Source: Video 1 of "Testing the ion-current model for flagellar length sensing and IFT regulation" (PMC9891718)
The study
The authors ask how the green alga Chlamydomonas reinhardtii senses the length of its flagella. They measure and alter calcium in the flagella, and quantify intraflagellar transport (IFT), to test a model in which calcium entry reports length.

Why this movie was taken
It is the control for the live calcium imaging, for comparison with cells given EGTA or extra calcium and with a calcium-channel mutant. The cell is a pf2 mutant expressing DRC4-GCaMP: the calcium sensor GCaMP (brighter when free calcium rises) fused to an axonemal protein, so it is anchored along the flagella. Live imaging was done while flagella were regrowing after pH-shock removal, with cells on poly-lysine-coated glass under agarose, which limits gliding. Single greyscale panel, TIRF microscopy, 20 frames per second, played in real time; no clock is printed. The file holds about 350 distinct frames among 1050, so many frames are repeats. Scale bar 5 µm.

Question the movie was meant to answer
How does the calcium signal in the flagella of a control cell behave over time, where along each flagellum, and how do the two flagella compare?

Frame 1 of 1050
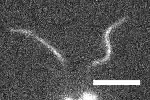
This cell is regrowing its two flagella, and at this moment both hold a modest calcium-sensor signal along most of their visible length, with no obvious local burst. Each flagellum is a microtubule axoneme inside a membrane continuous with the cell's, built at the tip from parts delivered by intraflagellar transport (IFT) trains. Calcium enters through channels, including CAV2, which other work places at the flagellar tip (PMC11621555). In the ion-current model, a longer flagellum carries more channels, so it admits more calcium, which restrains the injection of new IFT trains at the base. The control movie tests how calcium actually behaves over time.

DRC4-GCaMP sits in the nexin-dynein regulatory complex, so it reports calcium from fixed sites on the axoneme, though brightness also depends on sensor amount and closeness to the glass. Each flagellum shows about 7 µm clearly, but both fade toward their bases, probably because they rise out of the thin TIRF layer, and a dim gap of 2–3 µm separates them from the cell body. Their true length therefore cannot be read here, and need not be short. The curved flagellum looks slightly brighter in its middle stretch. The bright patches beyond the bases are probably the cell body, perhaps chloroplast autofluorescence. One frame cannot separate resting calcium from a small rise.

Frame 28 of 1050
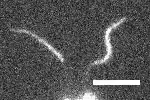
The curved flagellum has a rapid calcium rise that starts distally. DRC4-GCaMP brightens in the distal half and at the tip within about a tenth of a second, the lower bend follows more weakly, and the stretch nearest the cell body does not change. The raised signal has two crests about half a second apart and lasts to the end of this 0.9 s interval. The sensor is fixed to the axoneme and the flagellum barely changes shape or position, so a calcium influx explains the jump better than new sensor or movement toward the glass.

The lower bend gains late while the tip dims. That would fit entry through distal channels, perhaps CAV2, followed by spread toward the base. The sensor's own slow decay may prolong the signal.

The straighter flagellum stays steady through its partner's first crest, then brightens by roughly a third in its proximal half during the second, with little change at its tip. A weak common trigger is possible for that moment, but the partner's larger first rise had no counterpart, so the two flagella can admit calcium separately despite sharing a cell body. A rise this fast cannot reflect growth; it is superimposed on any length-dependent average.

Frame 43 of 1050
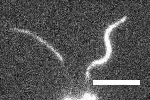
The curved flagellum undergoes a second, larger calcium influx within this half second. Its DRC4-GCaMP signal first sags, as the earlier rise subsides, then climbs steeply in about 0.2 s and stays high. The tip, distal half and mid-shaft brighten together, the lower bend a few hundredths of a second later, and the stretch near the cell body last, about 0.1 s behind, so I see no clear wave starting at the tip. Channels probably open along much of the membrane, or calcium spreads faster than these frames resolve; display saturation may also hide a gradient. This weakens my tip-to-base suggestion, although the base still fills last.

The stretch near the base, formerly almost lost in noise, now shows clearly. The flagellum keeps its shape, so it has not grown: calcium has revealed sensor already there, and visible length depends partly on calcium level.

The partner's modest proximal rise fades meanwhile, with no matching surge. Because one membrane joins both flagella, a cell-wide depolarisation should reach both, so the trigger is probably local to one flagellum, perhaps strain at its contact with the glass.

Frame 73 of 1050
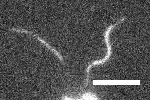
The curved flagellum holds its calcium rise for about two thirds of a second, then begins to clear it over the last third of a second, so influx has probably fallen below removal. DRC4-GCaMP dims first at the tip and then along the shaft, leaving the proximal stretches relatively brightest; the tip also dimmed first after the initial rise. If calcium left mainly by draining into the cell body, the base should empty first, so the order favours local extrusion, probably by calcium pumps in the flagellar membrane, perhaps faster at the narrow tip. Alternatively, less distal sensor, slight tip lifting, or display saturation masking an earlier fall along the shaft could create this order. GCaMP's slow unbinding means free calcium probably fell faster than the signal.

The partner has only a short event of its own: its stretch toward the cell body and then its proximal end brighten for about a third of a second while the curved flagellum is at its plateau, and its distal half does not change. Calcium may enter there locally or arrive from the cell body, though the base dipping toward the glass would look similar. Because length is essentially unchanged while calcium swings, any length readout would have to average over many such events.

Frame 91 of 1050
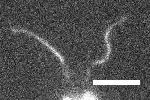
The two flagella now move in opposite directions: over about 0.6 s the curved one keeps clearing its calcium, while its partner begins another proximal rise at the very end. In the curved flagellum DRC4-GCaMP falls along the whole shaft, and the stretch near the base, previously relatively bright, fades almost into noise. This late proximal loss weakens my case for local pumping alone; drainage into the cell body could also contribute.

The partner stays steady for most of the interval, then brightens in its proximal half within about 0.1 s, and its basal stretch becomes visible while the tip does not change. Its rises so far have all been proximal. Calcium may be entering there or arriving from the cell body, rather than through channels at the tip; in the study's recording of a CAV2 mutant, one flagellum likewise shows repeated events confined to its proximal third, so such events need not involve CAV2. A slight lowering of the base toward the glass could look similar.

A shared trigger would have to act with a long delay, so the flagella are probably firing independently, although one offset pair cannot establish that.

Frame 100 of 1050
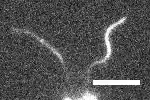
The curved flagellum fires a third calcium influx, and this time its direction is resolved: calcium rises first at the tip, then toward the base. DRC4-GCaMP is still low when the interval opens; it brightens in the distal tip region, then the upper bend and mid-shaft, while the lower bend has only begun to rise by the end of this 0.3 s. This revives the tip-to-base idea I had weakened, and fits entry through distal channels, probably CAV2, followed by diffusion or sequential channel opening. The front needs about 0.1 s to pass from the tip to the mid-shaft, and these frames cannot separate the two. Supply from the cell body is unlikely for this event, since the stretch nearest the cell does not rise with it, though its distance from the glass also mutes it.

The partner does not join in: its proximal rise, which began earlier, simply persists for most of the interval and then starts to subside, with its tip unchanged throughout. One flagellum filling from its tip while the other holds calcium near its base strengthens the case for independent triggering, with each flagellum handling calcium as its own compartment, as dye imaging also found (PMC3555763).

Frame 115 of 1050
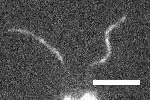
The curved flagellum finishes its third calcium transient and clears most of it within this half second. DRC4-GCaMP stays high along the shaft for the first 0.2 s or so, while the lower bend, reached last by the rise, brightens and the stretch near the cell body gains slightly. The signal then falls steeply in about 0.2 s, faster than after the second, longer rise, so influx has probably stopped and less calcium may have accumulated. Real clearance could be quicker still, as the sensor releases calcium slowly.

Tip, upper bend, mid-shaft and lower bend lose half of their gains at nearly the same moment. This order no longer needs faster pumping at the tip, as I suggested earlier, nor drainage through one end; removal by pumps spread along the whole membrane would give it.

The partner has no new transient, only the end of its proximal rise. Its tip becomes visible perhaps 0.2 µm farther out, far too fast for growth, so slight movement or a small tip calcium change is likelier.

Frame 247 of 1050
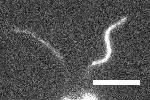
The curved flagellum passes through three separate calcium events in about 4.4 s, and they do not all start in the same place. After a quiet second, DRC4-GCaMP rises slowly over about 0.8 s, tip and distal half first, then mid-shaft, then lower bend, before fading from the whole length. This repeats the tip-first, base-last pattern and fits distal entry, probably through CAV2. About half a second later the mid-shaft and lower bend brighten on their own for about 0.4 s while the tip and upper bend stay dim, so calcium can also enter the proximal part directly, presumably through other channels; slight settling of that stretch toward the glass could add to it. The last event is a much larger load: the distal half leads by less than 0.1 s, and nearly the whole shaft is then intensely bright.

The strong recovery shows that the curved flagellum's earlier dimming was mostly calcium clearance, not bleached sensor. Varying event size suggests different numbers of channels opening, or different opening times.

The partner produces no comparable rise and drifts slowly dimmer, which could be bleaching, lower resting calcium or slight lifting. Two flagella of similar visible length thus differ greatly in momentary calcium, so length alone cannot set it.

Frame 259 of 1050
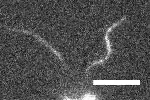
The curved flagellum now clears most of its large calcium load within about 0.4 s, so the channels behind this surge have probably closed. DRC4-GCaMP is still intense along the shaft at first, and the stretch closest to the cell body brightens, as if calcium were reaching the base last, though the base may also shift slightly relative to the glass. The lower bend and tip then lose their signal slightly ahead of the mid-shaft and upper bend, which stay brightest until they too fall steeply.

This differs from the earlier events, in which the proximal part stayed relatively brightest or all regions fell together. Drainage into the cell body plus membrane pumping, fastest at the narrow tip, could empty both ends first, but the lead is only about 0.1 s and display saturation could hide an earlier mid-shaft fall.

The partner has no burst and shows only flicker, so the load that filled the curved flagellum did not spill through the cell body into the other one.

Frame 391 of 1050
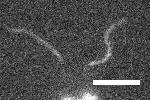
The curved flagellum fires twice in about 4.4 s, first modestly and then with a long, double-crested load. After the previous surge has cleared, a small distal rise subsides, and DRC4-GCaMP then climbs again in the distal half and mid-shaft for about half a second while the lower bend gains little and the stretch near the cell body almost nothing. A quiet spell of more than a second follows. The large load then begins along the tip, distal half and mid-shaft almost together, reaches the lower bend within about 0.1 s and the basal stretch last; a second crest starts distally before the first has cleared, so the whole rise lasts about 1.2 s. Distal entry followed by spread fits both crests. As it ends, the tip and distal half fall slightly first and the lower bend remains relatively bright, unlike the mid-shaft-last clearance I just described, so clearance order varies.

The partner again has no surge, only two brief brightenings of its proximal end and basal stretch, each about a third of a second. The repeated quiet gaps and sudden refilling suggest channels opening in bouts, whose timing or frequency, rather than steady calcium, would have to carry any length information.

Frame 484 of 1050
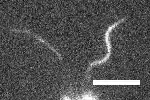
The curved flagellum rests, makes one small distal rise, then takes in two large calcium loads within about 3.1 s, so its channels can fire again soon after an event. DRC4-GCaMP stays low for about half a second; the distal half then brightens briefly without the lower bend. A longer bout follows: again the distal half rises first, a partial crest reaches the lower bend about 0.3 s later, and a full load then fills the shaft and the stretch toward the cell body, the whole bout lasting more than a second. It clears almost to rest, and about a third of a second later the next surge begins at the tip and upper bend, with the lower bend about 0.1 s behind. Both loads therefore support distal entry followed by spread toward the base. Such rapid refilling suggests little lasting channel inactivation, and the varying gaps between surges argue against a regular pacemaker.

The basal stretch appears late in each load, probably because calcium reaches sensor there, though that part may also sit closer to the glass.

The partner has no surge and is slightly dimmer late in the interval; this may be coincidence or slight lifting, but it again argues against a shared cell-wide trigger.

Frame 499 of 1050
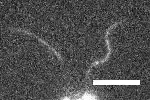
The curved flagellum lets its latest load finish spreading to the base, then clears most of it, all within about half a second. During the first 0.2 s, DRC4-GCaMP brightens along the stretch toward the cell body while the tip and upper bend have already passed their peak. The basal gain fits calcium spreading, or channels opening late there, after the distal start I just described; a slight shift in the height of the base remains possible.

The tip and upper bend then dim first, the mid-shaft follows, and the lower bend falls about 0.1 s later, so it stays relatively brightest with the basal stretch. The region that filled first therefore also empties first, as if one wave of raised calcium had passed from tip to base. Similar removal everywhere after a tip-first rise would be enough to produce this.

The partner has no surge, only small changes near flicker. By the end both flagella are similarly dim, which suggests that their resting signals are comparable, and that the large differences between them come mainly from transient influx rather than unequal sensor loading.

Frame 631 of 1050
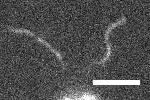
The straighter flagellum now fires its first large calcium surge, so it has working channels and a responsive sensor; until now it was quiet apart from small proximal rises, not incapable. DRC4-GCaMP brightens first in its distal part, within about 0.1 s along the whole shaft, and most strongly toward the tip; it is back near its resting level about 0.7 s after the start. The distal start fits entry through distal channels, probably CAV2, and differs from its earlier proximal rises.

The curved flagellum fires a distal-led surge before this one, is low during it, and fires a double-crested one after it that lasts more than a second, again filling the lower bend last. That opposite phase is the best evidence yet for independent triggering, but one such pairing does not establish true alternation.

Late in this 4.4 s interval, both flagella rise together for the first time. The curved one starts distally, and about 0.2 s later the straighter one follows with a clear, smaller surge, also distal-led, that lasts about 0.3 s. A weak shared trigger is possible, but so is chance overlap, since the curved flagellum fires often.

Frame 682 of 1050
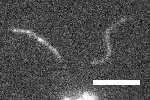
The straighter flagellum begins another, its third, calcium surge at the end of this roughly 1.7 s interval, while its partner stays low. Its DRC4-GCaMP signal first drifts down, leaving the proximal end relatively brightest. In the last 0.15 s or so its distal part rises first, then the mid-shaft, and the proximal end gains least. That reversal fits opening of distal channels, probably CAV2, with calcium not yet spread to the base. The shaft also looks sharper, so settling toward the glass may contribute, but a whole-field focus change is unlikely because the curved flagellum does not brighten.

The curved flagellum starts with its distal half raised, and over the next 0.3 s its mid-shaft and lower bend brighten while the tip fades. This again fits tip-to-base spread. The straighter flagellum does not strengthen with it, which weakens the shared trigger I suggested. About a second later the curved flagellum makes a small, brief rise limited to its distal half, with no counterpart in its partner.

The straighter flagellum, long quiet, is now in an active bout, so firing rate changes within seconds, without a matching change in length.

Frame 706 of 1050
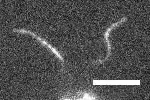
The straighter flagellum carries its new calcium load from tip to base, then begins clearing it, all within about 0.8 s. DRC4-GCaMP, at first strongest distally, becomes intense down the shaft within about 0.1 s, and the faint stretch toward the cell body appears shortly after. The signal stays high for roughly half a second, longest in the proximal part, before the distal half dims, leaving the proximal part brightest. This straighter flagellum now shows the sequence seen repeatedly in its partner, so distal entry, probably through CAV2, followed by spread toward the base looks like a property of both. Its earlier modest proximal rises, which never reached the tip, were probably a different kind of event, or movement.

As this load declines, the curved flagellum starts its own rise: after a full second without a large load, its tip and upper bend brighten over the last 0.2 s or so, with the mid-shaft about 0.1 s behind and the stretch toward the cell body still dim. That again fits distal entry, although its sharper outline allows a small height change. The handover resembles alternation, but could be chance overlap of two independently firing flagella.

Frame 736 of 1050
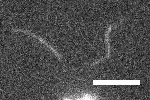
The curved flagellum completes its rise and clears it, while the straighter one finishes clearing its earlier load, so both return to a low state within about one second. In the curved flagellum, DRC4-GCaMP, at first strongest distally, reaches the mid-shaft and, more weakly, the lower bend within about 0.1 s, while the stretch toward the cell body stays dim; it then falls steeply over the next quarter second. The proximal part filling last and least again fits distal entry, probably through CAV2, followed by spread, and the fast fall suggests a brief channel opening. A slight distal brightening afterward could be a small influx, but is close to flicker.

By the end, about 2 µm of its distal part has faded to roughly half its earlier level and is nearly lost in the noise. Disassembly could not act in a fraction of a second; lower calcium, perhaps with the tip lifting slightly from the glass, is likelier.

The straighter flagellum keeps fading while its partner peaks, so calcium removal, like entry, seems to run separately in each. Their shared quiet shows that one need not fire as the other subsides, which weakens strict alternation.

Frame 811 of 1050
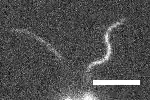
The curved flagellum fires two more calcium surges within about 2.5 s, with a small distal rise between them. About 0.4 s after the quiet moment, DRC4-GCaMP jumps from tip to mid-shaft while the lower bend lags slightly and the stretch toward the cell body stays dim. The distal half then dims first, and a brief second crest appears in the mid-shaft alone, so fresh entry there, not only spread from the tip, is possible. A modest distal brightening follows, then a low phase of roughly half a second. The second surge starts at the tip, reaches the upper bend and mid-shaft within about 0.15 s and the lower bend within a quarter second, and lights the basal stretch as the tip begins to fade. This fits distal entry, probably through CAV2, followed by spread toward the base.

The distal part that had nearly been lost is back at once, ruling out disassembly.

The straighter flagellum has no surge and stays near rest. Its active bout has lapsed while its partner fires twice, which further weakens strict alternation.

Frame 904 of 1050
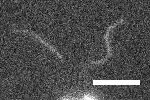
The curved flagellum fires three more calcium events in about 3.1 s. The first comes only a quarter second after its last load has drained from the shaft, while the basal stretch is still slightly raised: DRC4-GCaMP brightens in the distal half and mid-shaft, and the lower bend peaks about 0.3 s later as the tip dims. The second, smaller one repeats this, with a faint rise travelling from the distal half to the lower bend. Each needs fresh distal entry, probably through CAV2, because draining alone would not relight the far end first. The third is a full surge: the distal half leads, the lower bend follows in about 0.1–0.2 s and the basal stretch last; the load holds for about half a second and then clears within a third of a second.

Crossing roughly 4 µm from the distal half to the lower bend takes from about 0.1 to 0.3 s, slower in the weaker events. That is compatible with diffusion slowed by calcium binding, including to the anchored sensor, but sequential channel opening remains possible.

The straighter flagellum only flickers, so repeated firing by its partner neither triggers nor alternates with its own.

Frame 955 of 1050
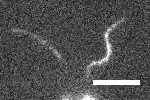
The curved flagellum rests, then takes in a new calcium load in two steps, all within about 1.7 s. DRC4-GCaMP shows one brief distal flicker and then fades, reaching its low point after roughly half a second. A modest rise then appears within about 0.2 s, strongest from the upper bend through the mid-shaft, and holds for about half a second while the lower bend stays low and the stretch toward the cell body dim. In the last 0.2 s or so the shaft becomes intense, the lower bend catches up and the basal stretch appears.

A small distal-leading rise has now preceded a full surge several times, so it may be the start of the same event. A few channels, perhaps CAV2, may open first and recruit others by depolarising the membrane locally; however, GCaMP's steep calcium response could exaggerate the second step, and small distal rises have also come and gone alone. The extreme tip barely changes in the first step, so entry need not start at the very end.

The straighter flagellum shows no surge, so any recruitment stays within one flagellum.

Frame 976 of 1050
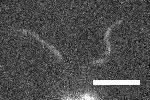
The curved flagellum holds its new calcium load for about a quarter second, then clears most of it over about 0.4 s, so influx has probably stopped or fallen below removal. DRC4-GCaMP fades first in the stretch toward the cell body, then in the lower bend, while the distal half and mid-shaft stay brighter until they too drop at the end. This base-first order suits drainage into the cell body, or distal channels, perhaps CAV2, closing late. Slight lifting of the base could also contribute.

Earlier loads cleared tip first, nearly uniformly, or mid-shaft last; this contrary case confirms that the order varies between events, so it cannot identify one removal route.

The straighter flagellum has no surge. Its last 0.8 µm or so fades at the end, too fast for shortening, so lower calcium or tip lifting is likelier. Both flagella end similarly dim, again suggesting comparable resting signals.

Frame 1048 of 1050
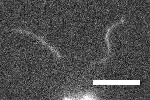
Both flagella stay near rest for about 2.4 s, the longest spell in this movie without a large calcium load in either. In the curved flagellum, DRC4-GCaMP makes only two small, brief rises, one in its distal half and, about half a second later, one in its mid-shaft, each about 0.2 s long and neither followed by a surge. The first resembles the small distal-leading rises that preceded full surges, so such a start can fail. The tip is then very faint for about 0.2–0.3 s before the distal part returns at the end; lower calcium or tip movement in the thin TIRF layer could produce that.

The straighter flagellum's faded tip is visible again, confirming that it had not shortened.

Across this control movie, calcium comes in irregular, often distal-leading bouts, about twenty in the curved flagellum and three in the straighter one, although the two visible lengths are similar. Any length signal would therefore need averaging over longer times or many cells; one cell cannot test the ion-current model.

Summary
Chlamydomonas builds each flagellum around a microtubule axoneme, supplied by IFT. In the ion-current model, calcium entering through flagellar channels reports length and restrains IFT injection. DRC4-GCaMP, fixed to the axoneme, shows that this cell admits calcium in brief, irregular surges. Times assume 30 file frames per second (35 s in total); at that rate IFT trains in a companion movie move at 2.1–2.5 µm/s, matching the published 2.1 µm/s (PMC5662288).

The curved flagellum surges from the first second on, about 20 times in all, including near 1.7, 3.5, 8.3, 12.5, 16, 23.6, 27 and 32 s. The straighter one has small proximal rises near 0.9, 1.6, 3, 10.6 and 12 s, and full-length surges near 18, 21 and 23 s. Both are near rest from about 32.5 s to the end. Most surges lead distally and reach the base last, fitting distal entry, probably including CAV2; a few curved events stay proximal or mid-shaft (near 7 and 25 s). Clearance order varies. Resting signal falls slowly in both, probably partly by bleaching. Neither flagellum measurably grows.

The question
The control signal is pulsatile: surges rise within about 0.1–0.3 s, mostly last 0.3–0.8 s at half height (up to about 1.2 s in double-crested bouts), and fall back to a low signal. They usually spread from the distal half to the lower bend in 0.1–0.3 s (frames 100, 484, 706, 811), though frame 43 rises almost uniformly. The two flagella fire largely independently, with no correlation between their signals, and the curved one far more often, about 0.6 against 0.1 surges per second; dye imaging likewise found independent elevations (PMC3555763).

The companion cell in EGTA shows no surges at all, so these need external calcium and are not focus changes. The movie answers clearly for timing and comparison, and fairly well for location, where saturation and TIRF height still affect apparent gradients. One cell without measured calcium or IFT cannot test length sensing.

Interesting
1. The flagella fire at very different rates despite similar visible lengths (frames 100, 484). Other work found about 0.15 spikes per second in wild type with no difference between the flagella nearer (cis) and farther (trans) from the eyespot, but a more active cis flagellum in a redox mutant (PMC13505981). Local adhesion strain, channel number or redox state could set excitability. I am confident of the difference here, not of its cause. Test: compare event rates across many cells of known cis–trans identity, and vary adhesion.

2. Small, often distal-leading rises sometimes precede full surges (frames 811, 955) and sometimes fail (before frames 484, 682, 1048). A few channels may recruit others by local depolarisation. Confidence is low to moderate, since GCaMP's steep response could exaggerate the second step. Test: faster imaging with a calcium-insensitive reference on the axoneme.

3. Calcium seems to have more than one entry route. The companion CAV2-mutant (ppr2) cell still surges often, but without a consistent distal lead, and one of its flagella fires mainly in its proximal third, like the proximal rises here (frames 91, 247). CAV2 at the tip may set where control surges start rather than whether they occur. This rests on one cell of each kind. Test: measure onset position and rate in many ppr2 and control flagella.

